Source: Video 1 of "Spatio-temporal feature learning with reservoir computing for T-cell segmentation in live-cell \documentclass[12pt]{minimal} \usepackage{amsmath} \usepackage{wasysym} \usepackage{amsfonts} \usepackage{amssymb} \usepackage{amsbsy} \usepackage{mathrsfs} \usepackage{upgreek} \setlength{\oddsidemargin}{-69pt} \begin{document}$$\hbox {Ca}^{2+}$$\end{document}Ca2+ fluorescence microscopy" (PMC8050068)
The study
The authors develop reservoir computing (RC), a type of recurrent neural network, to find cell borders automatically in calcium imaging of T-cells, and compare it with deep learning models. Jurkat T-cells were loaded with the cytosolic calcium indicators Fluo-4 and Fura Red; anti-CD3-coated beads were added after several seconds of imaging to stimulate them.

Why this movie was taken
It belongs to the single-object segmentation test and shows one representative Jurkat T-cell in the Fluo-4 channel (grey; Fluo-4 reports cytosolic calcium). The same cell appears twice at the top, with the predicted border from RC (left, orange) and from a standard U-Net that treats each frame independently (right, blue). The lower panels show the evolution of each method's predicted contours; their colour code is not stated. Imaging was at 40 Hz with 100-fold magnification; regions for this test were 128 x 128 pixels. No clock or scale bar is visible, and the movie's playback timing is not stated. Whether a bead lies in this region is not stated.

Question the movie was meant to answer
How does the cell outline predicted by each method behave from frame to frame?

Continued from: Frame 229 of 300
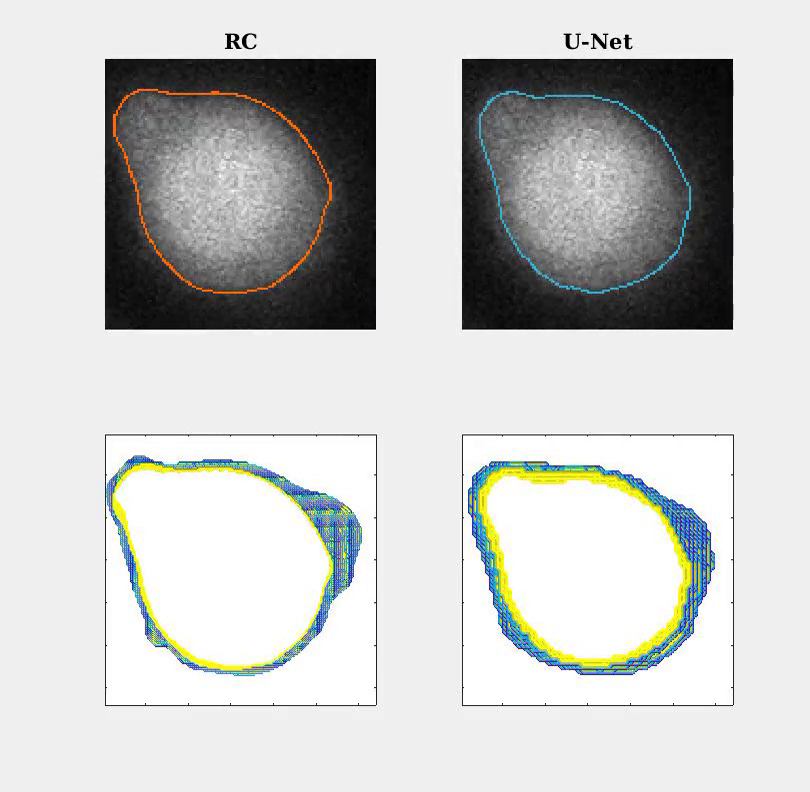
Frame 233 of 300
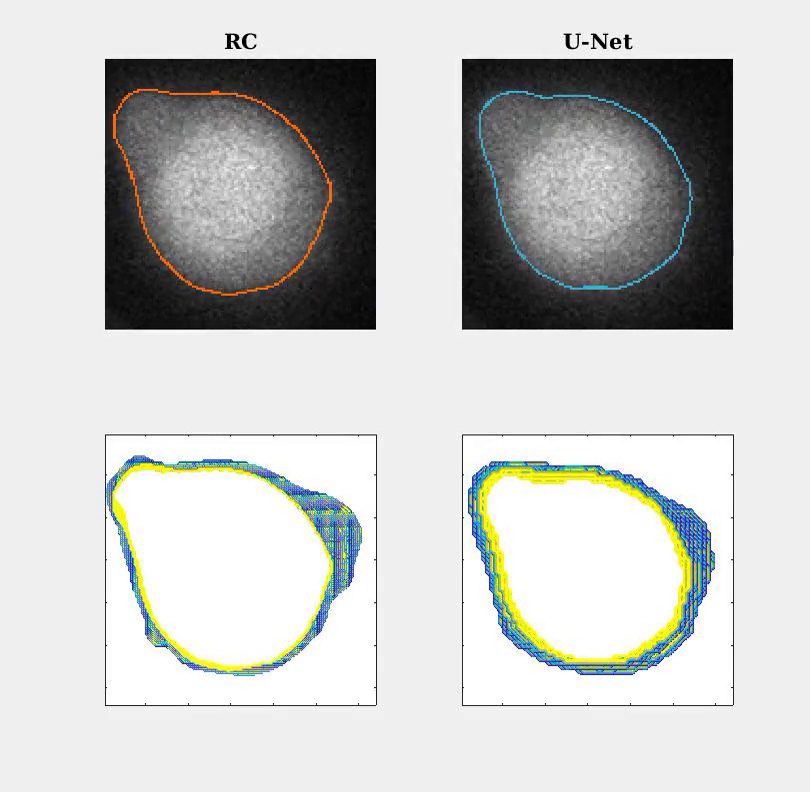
The T-cell keeps its probable calcium rise: Fluo-4 is still concentrated in the rounded centre at 233, and its slightly stronger contrast with the margin than at 229 is within earlier flicker. The flat, noisy state returns at 232, exactly 11 frames after 221, with the lower spot and distant glow, then vanishes. That again fits interleaved earlier time points. If so, successive flashes are probably only about half a second apart in real time, so the spot's unchanged look between them says little about how long it lasts.

The upper lobe carries about half of the body's signal both at the flash and in the calcium-rich state, so its dimness probably reflects thin cytoplasm or less dye and it shares in the rise. The main difference between the states lies at the outer body and flank, which are bright relative to the centre at the flash and much dimmer now. Stronger emission from calcium-bound Fluo-4 in the nucleus, or a body that has rounded and thickened, could explain that, and focus could contribute.

RC's border holds across both states, while U-Net's upper dip and lower edge fluctuate without visible cell movement.

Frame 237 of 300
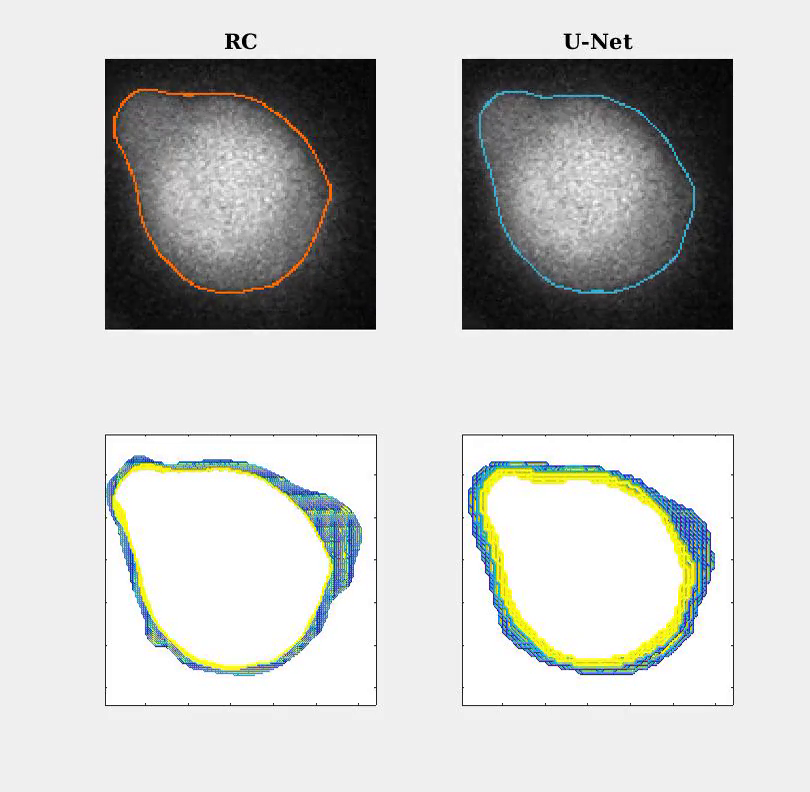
The T-cell stays in its probable calcium-raised state, with no visible progression: Fluo-4 remains concentrated in the rounded body, the upper lobe stays dimmer, and no wave or hotspot appears. The centre's contrast with the margin weakens slightly around 236 and recovers by 237, within the usual flicker.

The frames between flashes are probably half a second apart, making this about 2 s. That is long enough for calcium to even out across the cell, but clearance after stimulation usually takes many seconds. Stability here is therefore expected, and cannot show whether Orai entry, store release or their balance with pumps maintains the signal.

RC's flank corner softens and returns, while U-Net's upper dip and lower edge waver, ending a camera pixel or two farther out. One or two camera pixels, roughly 0.1 to 0.2 µm if the cell is about 10 µm wide, is a possible edge movement over 2 s, but the Fluo-4-filled body shows no matching change, so noise at the dim margin probably drives both.

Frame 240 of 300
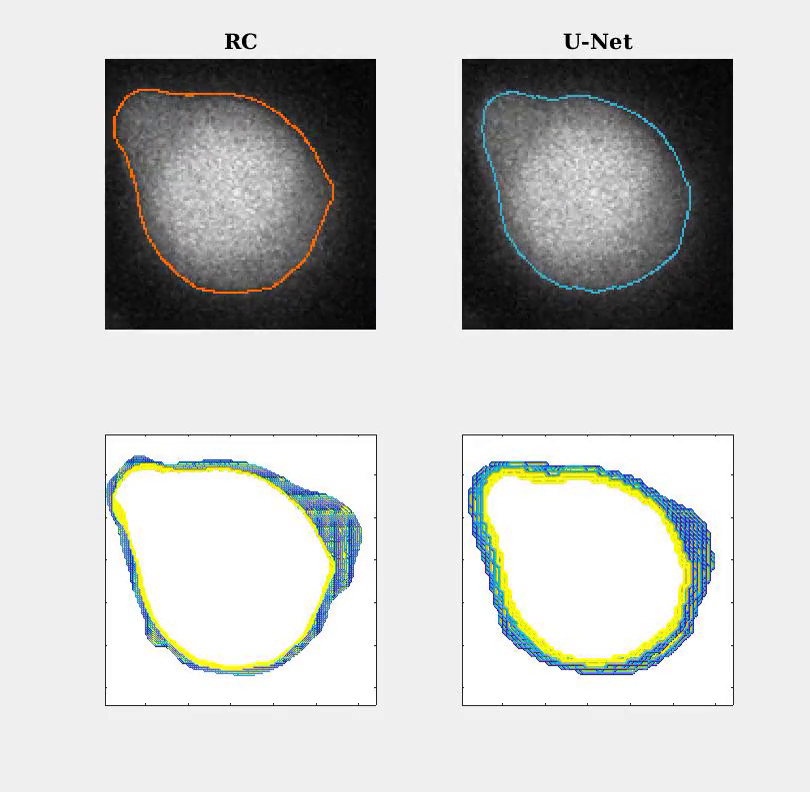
The T-cell holds its probable calcium rise without visible progression: Fluo-4 stays concentrated in the rounded body, the upper lobe remains dimmer, and brightness changes stay within flicker. No flat, noisy frame appears, as expected this soon after the one at 232 if they come every 11 frames.

At the flank the two outlines now move in opposite directions on the same cell. RC's corner creeps outward by about one camera pixel, while U-Net ends one or two pixels inward there and along the upper lobe. One membrane cannot do both, so neither shift demonstrates cell movement. Speed alone does not exclude it: if the cell is roughly 10 µm wide, each camera pixel spans about 0.1 µm, which an actin-driven edge could cover in the second or so that probably passes here.

U-Net's upper dip lies where the lobe joins the body, so it may follow a real shallow concavity, but its changing depth is probably noise.

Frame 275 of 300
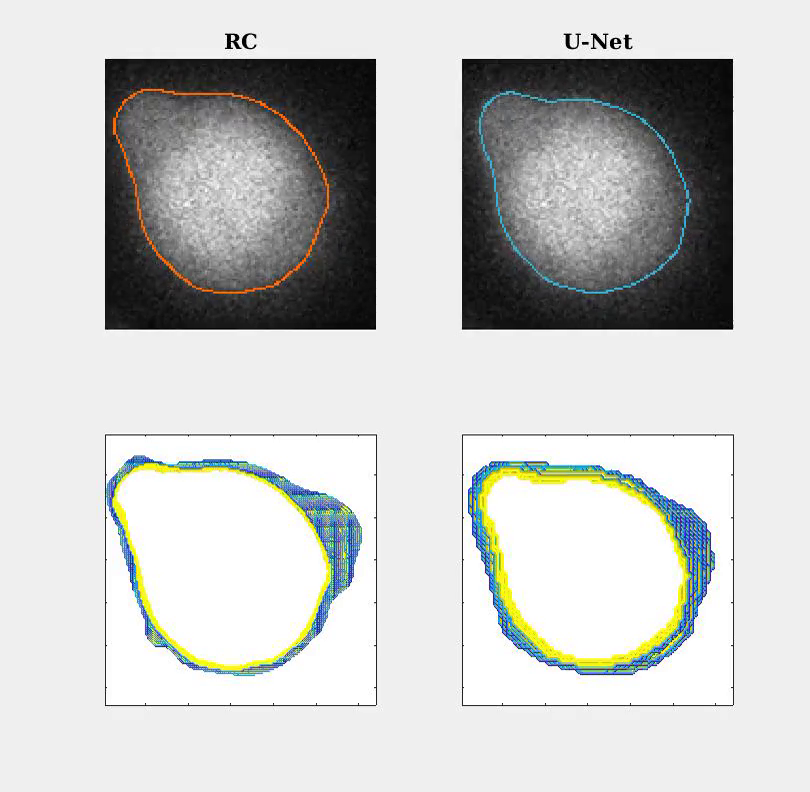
The T-cell sustains its probable calcium rise: Fluo-4 remains concentrated in the rounded body, the upper lobe stays dimmer, and no wave emerges. The background creeps up slightly relative to the body over the interval, and the grain coarsens a little, so emission may be falling by about a tenth. This could be the start of slow clearance, bleaching or a brighter background, and is far from a return to rest.

With ordinary frames about half a second apart, this interval adds about 16 s and brings the plateau to roughly 30 s. Pumps working alone would probably have lowered calcium noticeably in that time, so continuing entry, probably through Orai, becomes more likely, although nothing here reports channel activity.

The flat, noisy state at 243, 254 and 265, with the lower spot and distant glow outside the cell, again fits the 11-frame series and probably shows an earlier time. Faint flank signal also lies beyond both outlines there.

RC rounds off its flank corner, ending one or two camera pixels inward, while U-Net hardly shifts there and its upper dip comes and goes. Without a matching change in the Fluo-4-filled body, RC's shift is not demonstrated retraction.

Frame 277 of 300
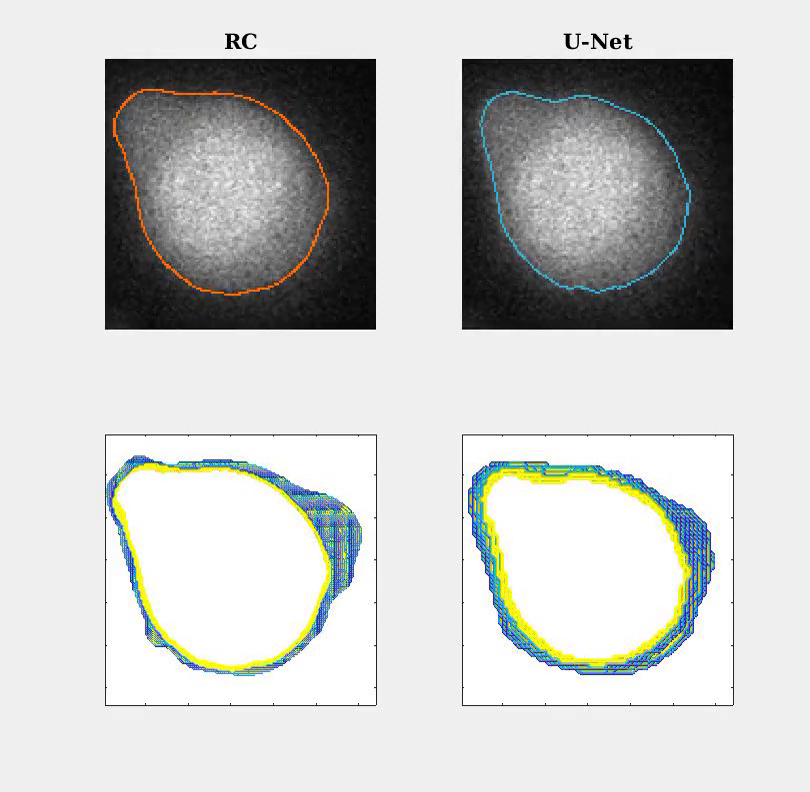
The T-cell keeps its probable calcium rise: Fluo-4 is again concentrated in the rounded body at 277, the upper lobe stays dimmer, and no wave or hotspot appears. The background grain looks finer than at 275, so one coarse frame is not by itself a sign of weakening emission.

The flat, noisy state between them, at 276, comes 11 frames after 265 and again includes the lower spot and distant glow outside the cell. It probably shows an earlier, lower-calcium time. If so, 275 and 277 are probably about half a second apart, too close together for Orai entry or pumps to change bulk calcium much.

RC's border barely moves through both states. U-Net deepens its dip where the lobe joins the body and gains a small notch along the lower edge. The Fluo-4-filled body shows no matching indentation, so this is probably uncertainty at the dim margin, not membrane movement.

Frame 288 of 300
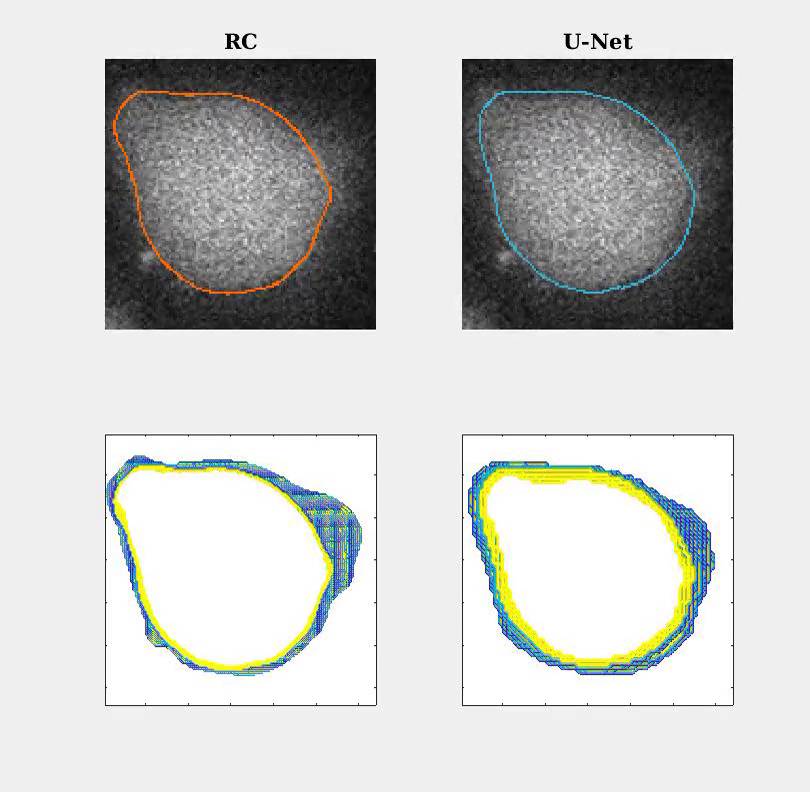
The T-cell now appears in its earlier, lower-calcium state for a sustained run, which probably does not mean calcium was cleared. The bright centre is still there at 280 and gone at 281, and the flat, noisy Fluo-4 pattern, with lower spot and distant glow, holds through 288. Pumps could not empty the cell in one step without passing through intermediate levels. Ordering by file name explains it better: once the longest-numbered images run out, the shorter, earlier numbers follow one another. Frame 281 continues directly from the flash at 276 in flank, spot and glow.

If so, these are successive early images, probably half a second apart and covering about 4 s before the calcium rise, with leak and pumping in balance. The spot and glow stay put over that time, so neither is a fleeting calcium release, while the flank glow is already fading slowly.

RC regrows its flank corner by one or two camera pixels. U-Net also moves outward there and loses its upper dip by 288. Neither outline demonstrates spreading, and faint flank signal still lies beyond both.

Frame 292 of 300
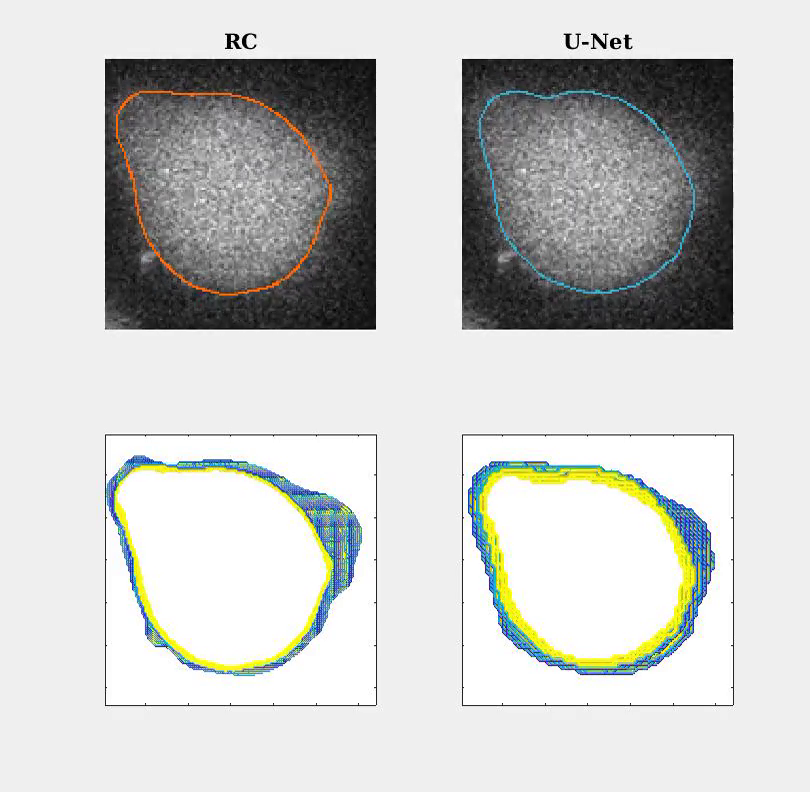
The T-cell probably remains in its earlier, lower-calcium state, although its Fluo-4 signal becomes slightly less even. The body stands out a little more at 292 and the upper lobe looks dimmer beside it, with no wave or local hotspot. This could be a first small calcium increase in the thicker body or nucleus, but so slight a difference after a dimmer frame at 290 is no larger than flicker. If these are consecutive images about half a second apart, some 2 s have passed, enough for a real small change, yet photon noise or per-frame display scaling explains it as well.

The lower spot stays outside the body throughout and is still distinct at 292, which supports attached debris or a short protrusion over a brief calcium release.

U-Net regains its dip where the lobe joins the body from 289 and deepens it by 292, probably following the lobe's weak contrast. RC instead trims the lobe's outer side by one or two camera pixels and briefly softens its flank corner. The methods disagree about the same lobe, so neither demonstrates retraction.

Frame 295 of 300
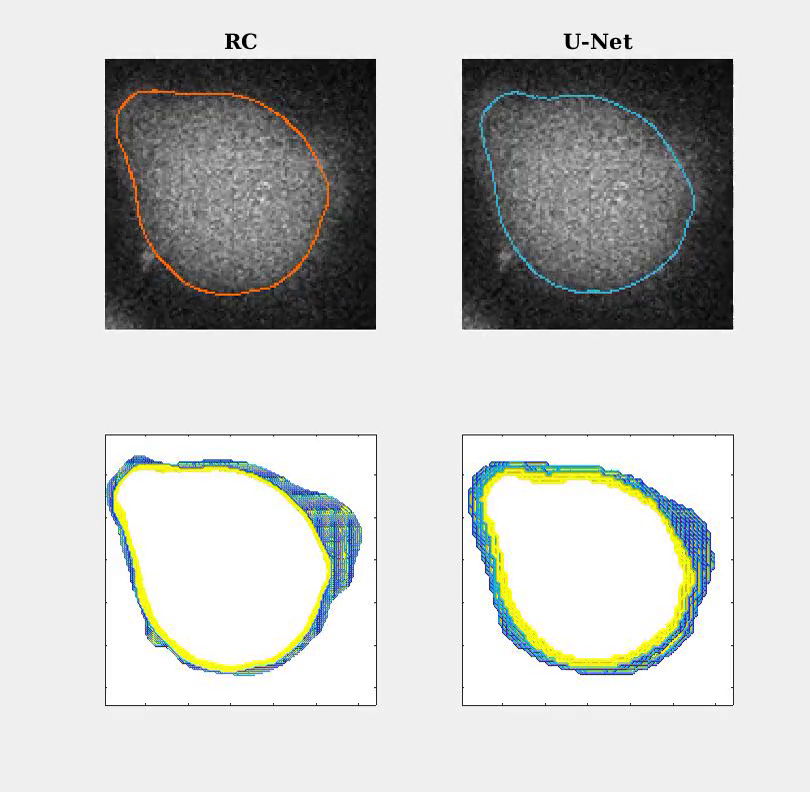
The T-cell probably stays in its earlier, lower-calcium state. The slightly stronger body signal at 292 does not grow into a rise: Fluo-4 holds through 294 and looks dimmer and smoother at 295, so my suggestion of a first small calcium increase loses support.

At 295 a few clustered bright pixels appear inside the body toward the flank. In other work, early T-cell calcium microdomains can be this small and brief, but one frame cannot separate that from photon noise. If brightness is scaled to each frame, such pixels could also make the rest look dimmer. The lower spot blurs in the same frame, so defocus may contribute.

A small flank glow just outside RC's corner is clearest at 293, then weakens, consistent with thin cytoplasm near the visibility limit. RC rounds that corner by about one camera pixel at 295, while U-Net moves slightly inward and back out. These shifts probably track fading contrast, not membrane retraction.

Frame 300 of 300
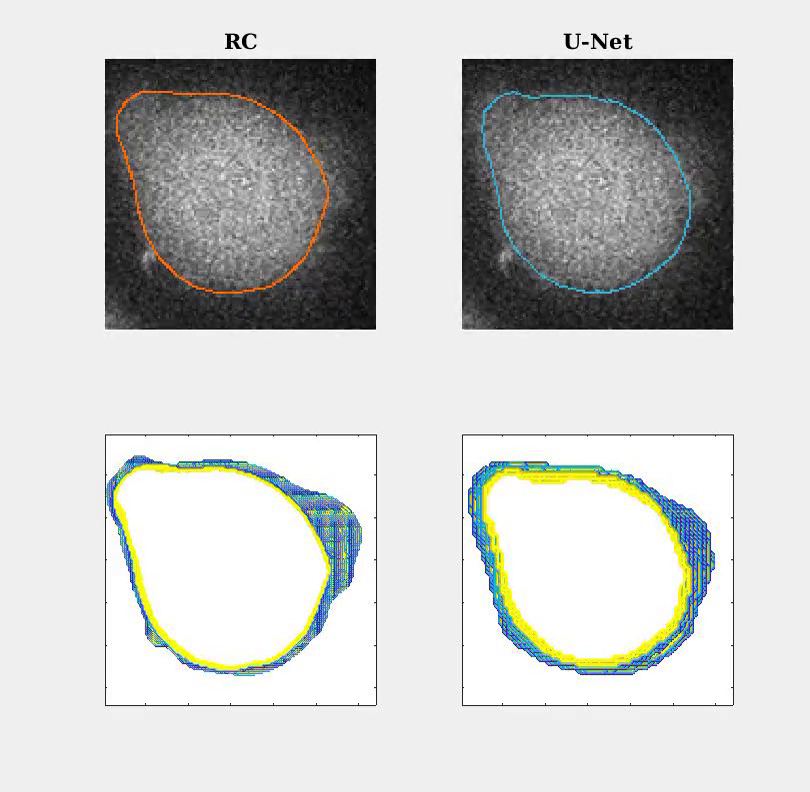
The T-cell ends in its probable earlier, lower-calcium state, with no wave, lasting rise or local calcium signal. The clustered bright pixels seen inside the body at 295 are gone by 296, so photon noise explains them at least as well as a microdomain. Body brightness wavers, lower at 299 and higher at 300, without a trend, as expected if leak and pumping are in balance.

The lower spot is distinct again at 300, so its blur at 295 was not loss of the structure. Faint flank glow still lies outside both outlines and is probably thin cytoplasm.

RC barely moves, while U-Net moves one or two camera pixels inward at the flank and its upper dip becomes shallower. Over the whole movie, RC's accumulated contours spread mainly at the flank, where it drifted slowly, whereas U-Net's spread around the entire cell. The last ten images look almost the same as frames 6 to 11, which probably follow them in real time. Yet at frame 6 both methods placed the flank edge 12 to 14 camera pixels farther out. The cell did not change that much between them, so RC's steadiness does not prove accuracy, and neither outline can be read as cell movement.

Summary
A Jurkat T-cell keeps resting calcium low by balancing leak against pumps. In other work, anti-CD3 triggers store release, then sustained Orai entry. The images here are probably not in time order. A flat, noisy state appears in frames 1 to 5, every 11 frames from 12 to 276, and from 281 to 300. Moving those 50 frames to the front makes the flank, spot, distant glow and margin signals all change smoothly. The pattern fits every twentieth image of 6,000 taken at 40 Hz, sorted by file name, so steps are probably 0.5 s and the movie covers about 150 s; the companion movie's clock also spans 150 s.

Read that way, the cell rests for over 100 s while its flank slowly dims. Fluo-4 in the body then rises about two- to fourfold over roughly 10 s (frames 183 to 204) and stays high for more than 30 s, with perhaps a tenth lost by 280. This is probably a global cytosolic calcium rise; the recording ends with calcium still high. No bead contact or wave is seen, so receptor triggering is unproven. Without the Fura Red ratio, focus and dye distribution could contribute.

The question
RC's outline is the steadier: successive outlines overlap by a median of 99%, against about 97% for U-Net. RC hardly reacts to the single-frame flashes, and its main change is a slow inward drift at the flank, about 13 camera pixels from frame 1 to 226. U-Net jumps outward at 6, encloses about 8% less at each flash before the calcium rise, although the flank is brightest there, and wavers all round the margin. Accuracy cannot be judged, because no reference border is shown. Frames 6 and 300 are nearly the same image, yet both methods place the flank edge 12 to 14 camera pixels farther out at 6. RC may carry its memory through a scrambled sequence, or its outlines may be in true time order while the images are not: its flank edge follows the re-sorted flank signal more closely than the signal as shown. U-Net should depend on the image alone, so its jump is unexplained. Steadiness here is therefore not evidence of correctness.

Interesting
First, with time re-sorted, the flank fades without interruption, and its half-signal edge moves inward about 17 camera pixels in 100 s, while the opposite and lower edges stay within about 3. If the cell is about 10 µm wide, that is near 0.02 µm per second, slow enough for a withdrawing protrusion. Confidence is moderate that the change is real, lower on its cause, since thinning, dye loss or focus drift could mimic it. Test with a membrane dye, fixed display scaling and the original timestamps.

Second, the flank patch in frame 1 peaks at more than twice the body signal and is gone by the next image, probably 0.5 s later. Drifting debris fits well; a microdomain, lasting about 64 ms in other work (PMC8906516), would be caught in one image only. Confidence is low. Test with the full 40 Hz series, the Fura Red ratio and Orai or NAADP blockade.

Third, the calcium rise starts late and gradually. The upper lobe keeps about half the body's signal throughout, so it shares the rise, while the outer margin lags. Late bead contact or a delayed response could explain the timing; nuclear Fluo-4 or a rounder body could explain the bright centre. Confidence is moderate for the rise, low for its trigger. Test with bead contact times, a nuclear stain and confocal sections.

